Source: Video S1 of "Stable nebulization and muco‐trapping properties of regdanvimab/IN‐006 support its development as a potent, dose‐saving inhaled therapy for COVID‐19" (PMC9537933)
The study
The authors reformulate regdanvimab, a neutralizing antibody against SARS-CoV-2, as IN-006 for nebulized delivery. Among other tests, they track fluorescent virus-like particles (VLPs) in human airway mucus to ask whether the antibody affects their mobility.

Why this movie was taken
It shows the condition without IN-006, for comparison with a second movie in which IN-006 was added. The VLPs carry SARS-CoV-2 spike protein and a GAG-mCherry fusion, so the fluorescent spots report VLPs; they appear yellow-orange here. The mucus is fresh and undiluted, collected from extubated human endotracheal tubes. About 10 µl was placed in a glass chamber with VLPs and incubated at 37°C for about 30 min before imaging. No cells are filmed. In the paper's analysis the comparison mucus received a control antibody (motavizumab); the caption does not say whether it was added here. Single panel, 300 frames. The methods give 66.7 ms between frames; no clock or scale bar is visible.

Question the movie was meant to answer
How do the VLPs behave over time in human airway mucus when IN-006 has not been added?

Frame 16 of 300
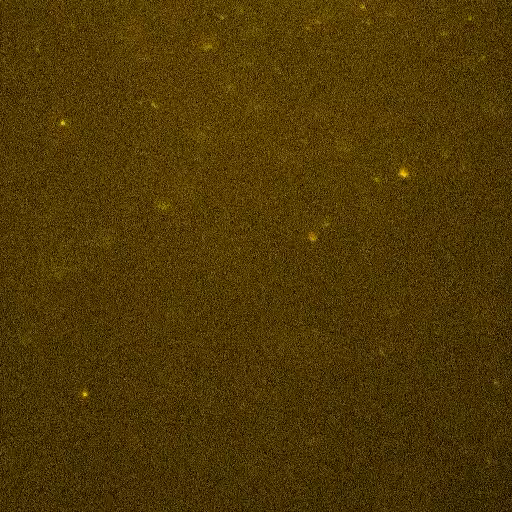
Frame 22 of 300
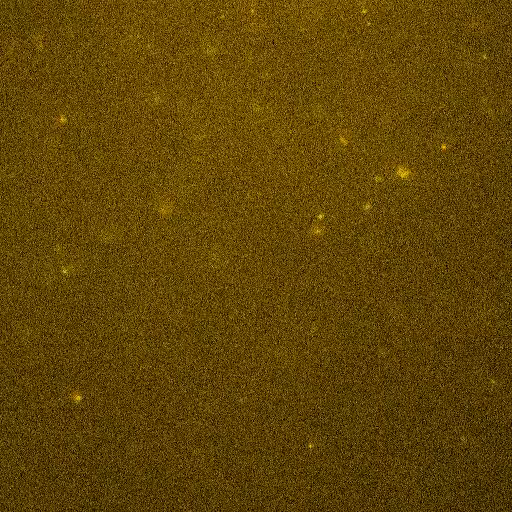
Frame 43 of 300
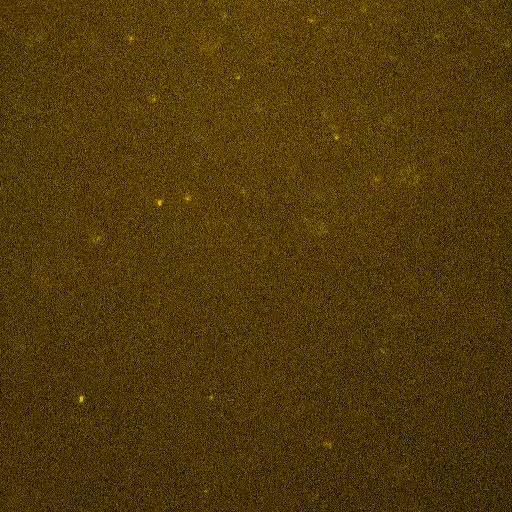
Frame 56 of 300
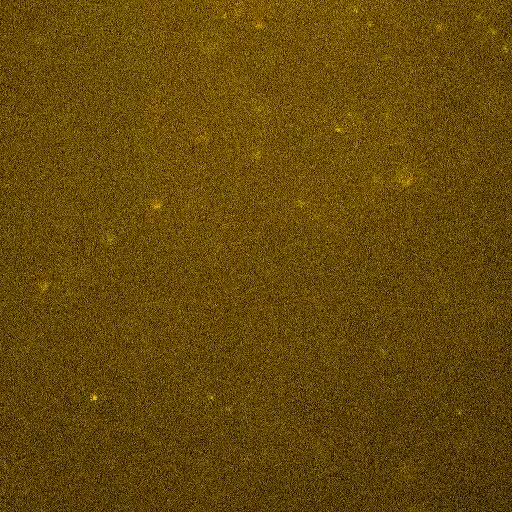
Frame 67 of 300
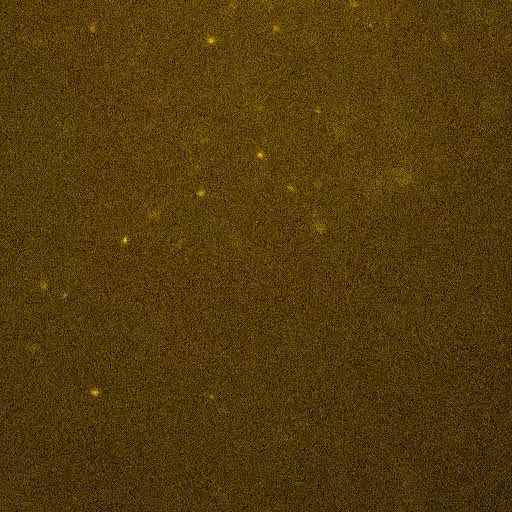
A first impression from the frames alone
A VLP keeps being found in one small neighbourhood for about 15 s, suggesting a cage wider than its one-second displacement. Seen: a bright spot is present or refocuses in nearly every sampled frame from 9 to about 138, then again from 160 to 231. By eye, all positions fall within about 5% of the field width, with no clear net drift. The notes treat these as separate short episodes; across the sheets they look like one long residence. Another VLP crosses a larger distance in about 2.5 s, so a free particle that mobile should have left. Inference: motion that looks diffusive up to about 1 s may become confined at 5-15 s, as in a large soft mucin cage. A slow, large particle could mimic this, and different VLPs could visit in turn.

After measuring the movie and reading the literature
A mobile virus-like particle lingers in one patch
One of 23 mobile virus-like-particle tracks in antibody-free airway mucus stayed inside a patch about 27 pixels wide for about 16 seconds although it jiggled as fast as roaming neighbours, which suggests, but from one example does not prove, loose confinement.

What cannot be settled comes first. Identity across one gap, depth, and repetition in a second control movie are not testable here, and the longer half of the track does not by itself reject free diffusion (p = 0.27).

The sighting is real. One bright VLP at lower left is detected in 218 of 239 frames, about 16 s, within 27 x 26 px, blurring and refocusing. A nearly immobile VLP rules out drift. Synthetic walkers placed in the real frames show that the tracker reproduces true spread in 4 of 5 cases; the fifth was lost early. Frames 141-155 are a gap. The joining rule is permissive, but a bright spot appeared in only 13 of 250 other windows of this size just afterwards.

Is the residence more than luck? From frame to frame the particle moves like neighbours that wander much further. Its squared displacement bends at 0.3-0.7 s and is no larger at 6.7 or 10 s than at 3-4 s. Free walks with equal short-lag mobility stay as compact in 0.06-0.7% of runs, depending on the statistic. Correcting for 23 mobile tracks gives 0.009 for extent and 0.06 for spread at lag 1, but 0.06 and 0.17 with mobility taken at lag 8. A harmonic well with 1-s relaxation fits best, yet the calibrated likelihood test is 0.013 uncorrected, about 0.3 corrected. Within frames 71-140 displacement climbs almost freely.

I therefore put loose confinement of this one particle at 55% and ordinary diffusion with selection at 30%. What is seen is a long, compact residence; a mucin pocket or a tether is untested. If there is a cage, its effect begins before one second, contrary to the first reader's phrase. A slow, large particle is unlikely.

It is 1 of 23 mobile tracks. The others match free walks, so nothing supports a general claim. In the IN-006 movie the sampled, deliberately stationary spots are pinned, which is a different state.

The paper's text passages, Figure 1 and supplement give mobility averages and no residence analysis. The nearest paper opened, PMC8941132, already treats virus confinement in human airway mucus as a harmonic well, at a tighter scale; PMC3517622 reports wide, uneven pores in porcine airway mucus. What is left is one wider and faster example, about 4 um if the pixel size of a related study applies. Several long control movies would be needed.

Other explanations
1) Ordinary diffusion, the longest resident picked from many: about 30%. For: likelihood test and pre-gap results, correction at lag 8 not significant. Against: extent at lag 1 corrected 0.009. 2) Two VLPs in turn, joined across the gap: about 10%. For: background-normalized brightness falls from 48 to 40; a free walker would land within the observed 1.1 px only 0.9% of the time, and within the 14 px search radius 77%, so the relink is permissive; the endpoints are also faint detections. Against: only 13 of 250 same-size windows elsewhere had a bright spot in at least 3 of frames 155-184. 3) Slow or large particle: about 3%; lag-1 mobility is typical of mobile tracks. 4) Tether to a floppy strand: not separable from a pocket in 2D; inside the 55%. 5) Drift, splicing, noise or tracker: about 2%.

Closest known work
Nearest: PMC8941132 (passages opened): influenza virus and 100-nm particles in human airway mucus, 10-s traces, harmonic-well confinement energy and trajectory diameter. Same: virus-sized particle confined in airway mucus. Differs: tight confinement with 0.2 um scale bars. Left as new: only one example of a wider, faster residence, with a SARS-CoV-2 VLP. PMC9217165 (passages opened): 100-nm particles in endotracheal-tube mucus classed as Brownian, fractional or hopping. PMC3517622 (passages opened): porcine tracheal mucus pores 80-1500 nm; virus immobilized, 5-s movies. PMC11256170 (passages opened): sister VLP study; MSD and Deff. PMC10966576 (passage opened): 0.156 um/pixel in a related muco-trapping study, used here as an assumption.

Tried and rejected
The first track started at a wrong position, joined only at frame 35, and was replaced by a check. The first likelihood null (0 of 60) was small and treated the free and confined starting positions differently; a check replaces it. Estimating D at lags 10-30 in the observed track alone weakens the spread test to p 0.02-0.07. Population-wide confinement was looked for and not found (other mobile tracks match free walks, KS p = 0.19; ensemble shows no plateau). Compact slow tracks with lag-1 MSD below 4 px2, e.g. (109,316), belong to a slower class and are not counted as repeats. Edge-restoring steps are also expected when a free walk is centred on its own mean, so are not used as evidence.

